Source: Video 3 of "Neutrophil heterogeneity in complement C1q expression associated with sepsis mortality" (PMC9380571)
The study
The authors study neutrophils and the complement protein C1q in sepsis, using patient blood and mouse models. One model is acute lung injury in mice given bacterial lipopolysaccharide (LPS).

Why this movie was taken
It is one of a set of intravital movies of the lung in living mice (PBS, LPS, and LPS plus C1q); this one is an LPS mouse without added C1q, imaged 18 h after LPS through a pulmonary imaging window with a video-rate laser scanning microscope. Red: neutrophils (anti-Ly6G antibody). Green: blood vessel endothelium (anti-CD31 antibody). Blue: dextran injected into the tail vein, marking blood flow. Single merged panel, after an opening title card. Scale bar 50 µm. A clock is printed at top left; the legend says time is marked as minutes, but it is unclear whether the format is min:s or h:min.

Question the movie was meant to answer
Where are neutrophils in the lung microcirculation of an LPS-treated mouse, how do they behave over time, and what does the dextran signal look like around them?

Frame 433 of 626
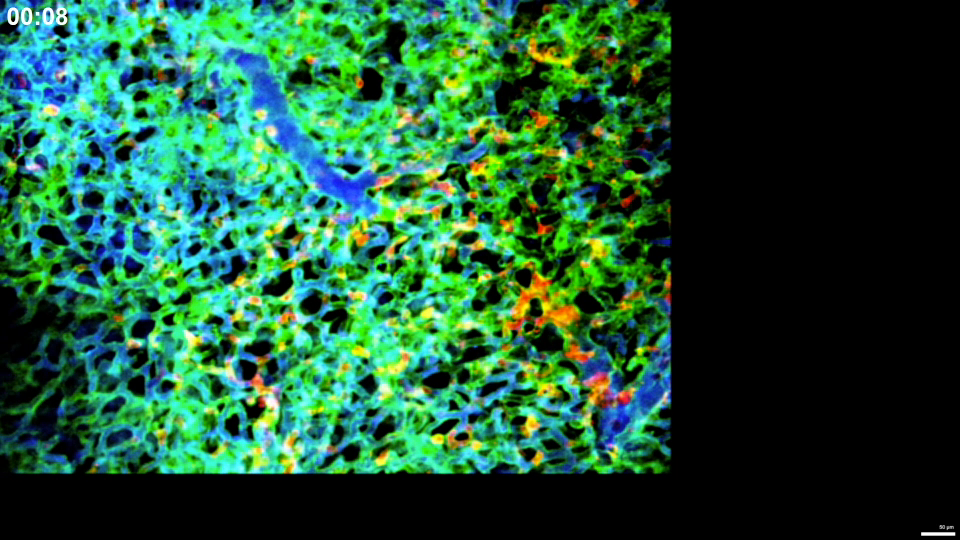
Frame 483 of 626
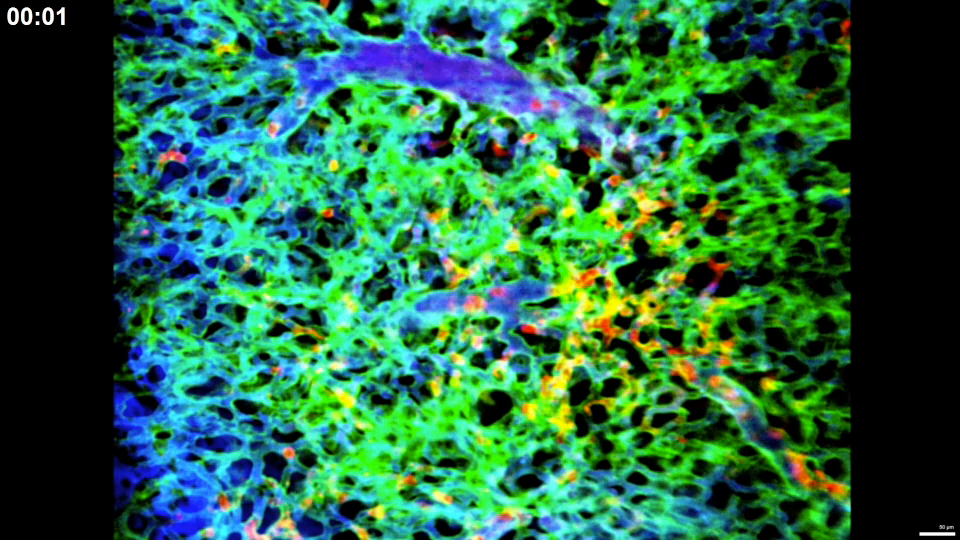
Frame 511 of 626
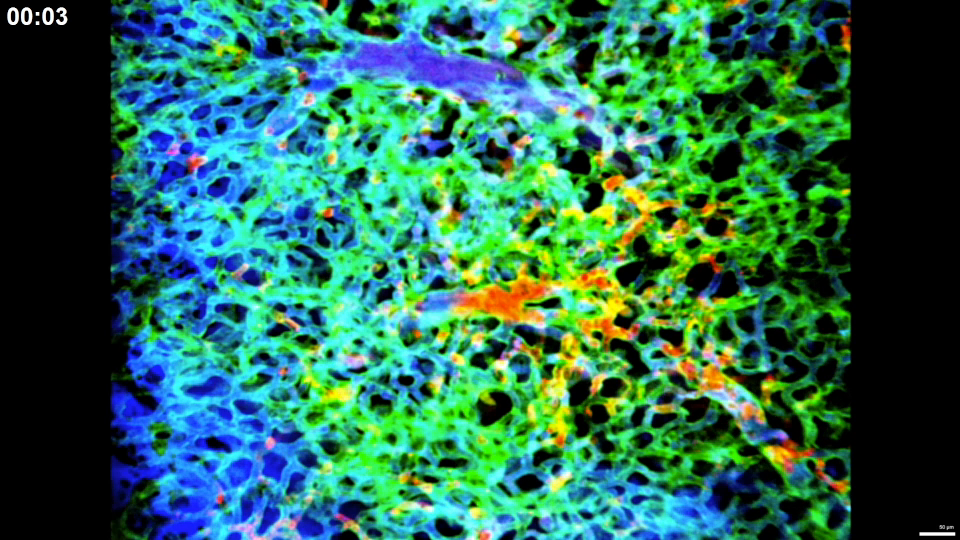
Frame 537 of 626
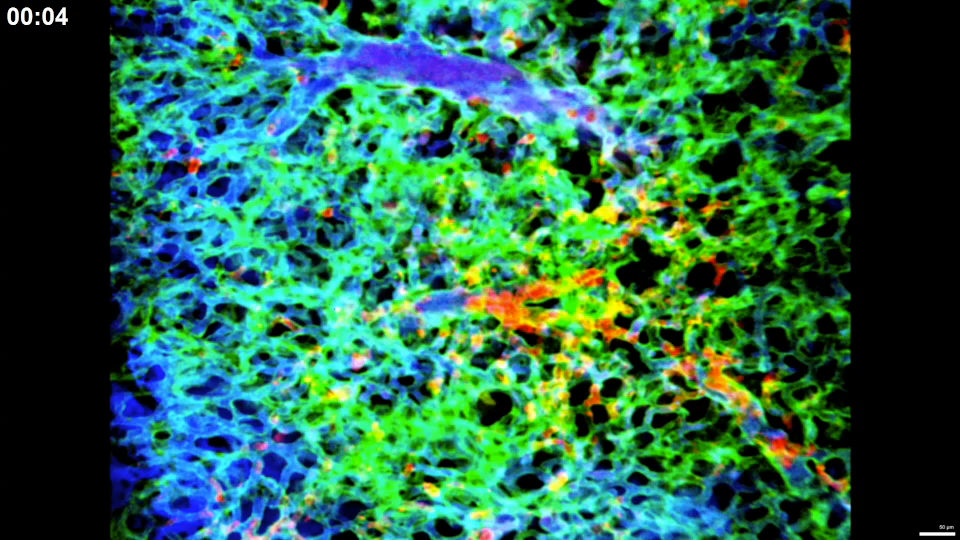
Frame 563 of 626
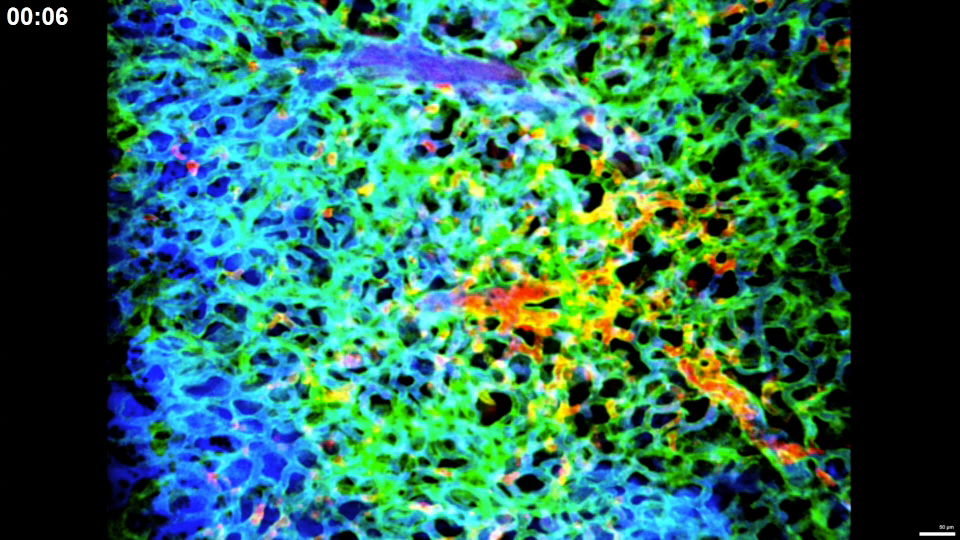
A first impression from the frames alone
Dozens of neutrophils fill a vessel end within about one recorded step, next to a patch already occupied. Seen: at 00:01 to 00:02 the lumen holds a few cells amid dextran; at 00:03 its end is densely Ly6G-positive while the opposite part still carries dextran. The adjacent patch was crowded beforehand. Inference: two-stage loading is possible, in which occupied capillaries raise local resistance and then catch an incoming bolus. The speed favours a preformed clump, or one released upstream, over one-by-one arrest. Abrupt arrivals also occur in the first field (by 00:08) and in the second field's lumen (00:05), so delivery may come in pulses.

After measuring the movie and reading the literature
A neutrophil clump plugs a lung vessel suddenly
In one vessel of one LPS-treated mouse lung, neutrophils equal in area to about 30 to 70 cells appear between two images probably a minute apart, push out the plasma dye at the vessel's end and stay for all eight later images, an event of the kind the authors already call newly trapped neutrophil aggregates.

First, what could not be tested: the file has one image per clock unit, so it cannot show whether the neutrophils arrived as a clump or one by one. And the test of the two-stage idea that could be run came out mixed to against.

The event itself is real in the pixels. Of eleven steps between Example 3's twelve images, one fills the end of the small central vessel. Before it, that end holds plasma dye and a few neutrophils. After it, Ly6G signal is saturated and dye falls from 177 to 12, while the other part of the lumen keeps its dye. The gain is 2,559 pixels, against at most 305 at any other step, and equals 33 to 67 single-cell areas. The fill persists in eight of eight later images, though the mass shrinks.

The field does change somewhat at the same step, with lower green correlation and extra red elsewhere. That counts in favour of a focal shift. But the lumen was already visible and dye-filled, its wall profile is unchanged, and other equally disturbed steps show no such fill.

A plug that displaces plasma is therefore well supported for this one vessel. A preformed clump is plausible, since Example 1 shows a compact mass that seems to move along its lumen, by eye. Yet a vessel of this size could carry tens of neutrophils in a minute (inference), so speed does not decide.

Three new large arrivals could be examined, one in Example 3 and two in Example 1. Surrounding capillaries were crowded beforehand at two of three, but dye-poor at only one of three, and Example 3's own surroundings ranked at 0.42 for dye. Only the patch on one side was dye-poor. Raised resistance is thus unproven.

Replication is thin. Video 2 is the same recording. The PBS and LPS+C1q movies, one recording each, show no comparable step. Example 2 has only a small arrival (501 pixels).

The source paper already reports the phenomenon: Figure 4F shows Example 1 with an empty lumen, then newly entrapped neutrophil aggregates. The supplement adds only legends for these movies. In-place aggregate growth is described in smoke-plus-flu mice and cluster growth after E. coli; Park 2019 could not be read. What remains is one step size and one instance of prior crowding. Video-rate imaging with platelets labelled would settle clump against stacking.

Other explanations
1) One-by-one stacking within the step: about 35%, not excluded. By inference a vessel of 20-40 um could carry tens of neutrophils a minute, so speed alone does not favour a clump. The deciding test (video-rate frames inside that minute) cannot be run on this file.
2) Focal or breathing jump: about 7%. For: field-wide green and red do change at this step. Against: the lumen was already in view with dye, its wall profile is kept, and the fill survives later imaging-state changes.
3) Projection or saturation exaggerating moving cells: about 5% as whole cause; it may inflate the cell estimate.
4) Unreported gap: about 8%. The clock is continuous but shows only whole units.
5) Cells backing out of the patch: about 10%. The patch did not lose red at arrival (0.39 to 0.40), but direction is unknown.
Rivals overlap and do not sum to 100%.

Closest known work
Nearest opened: PMC9380571 (the source; passages and Fig. 4): same phenomenon in the same movie, newly entrapped aggregates. Left as new: only the size of one step and prior crowding at one vessel.
PMC10906226 (passages): platelet-rich neutrophil aggregates occlude lung microvessels in smoke-plus-flu mice, growing in situ over about 10 min as neutrophils crawl in; slower, platelets imaged.
PMC8089477 (passages): lung neutrophil clusters enlarge as circulating neutrophils stop after E. coli; similar to growth beside an existing cluster.
PMC7145899 (review passages): describes Park 2019, neutrophil retention in septic lung linked to dead space. PMC6437604 (Park 2019 itself) was tried and is not in the open collection; that it is the source's ref. 28 is my inference, and whether it shows abrupt arrivals is unchecked.
PMC9289271 (passages): clustered neutrophils in LPS lung at 48 h.
Bennewitz 2017 (arteriolar microemboli, sickle lung): title only; not opened.

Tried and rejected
Focus/drift as whole cause: rejected. Replication in Video 2: rejected, same recording. Resistance precondition: tested, came out mixed to against; the null sites are random positions, not matched vessel ends, and n is 3. Two more Example 1 gains above 1,000 px (1,372 at 229 to 237; 1,949 at 243 to 247) were not counted as new: one is at the site filled earlier, the other I judged by eye to be the mass already in the lumen. Pulsed delivery: Example 1's two arrivals share one step, and Example 3's step has field-wide red gain (9,146 px, against about 850 in the two steps before), but 533 to 547 gained 6,631 px without a large lumen fill; too few events for a timing test. Micrometres: not relied on; Fig. 4F's 20 um bar and Example 1's 50 um bar look inconsistent by eye. Fade frames 225 and 231 gave false jumps and were dropped; the cut-off part of a check was redone in a check.

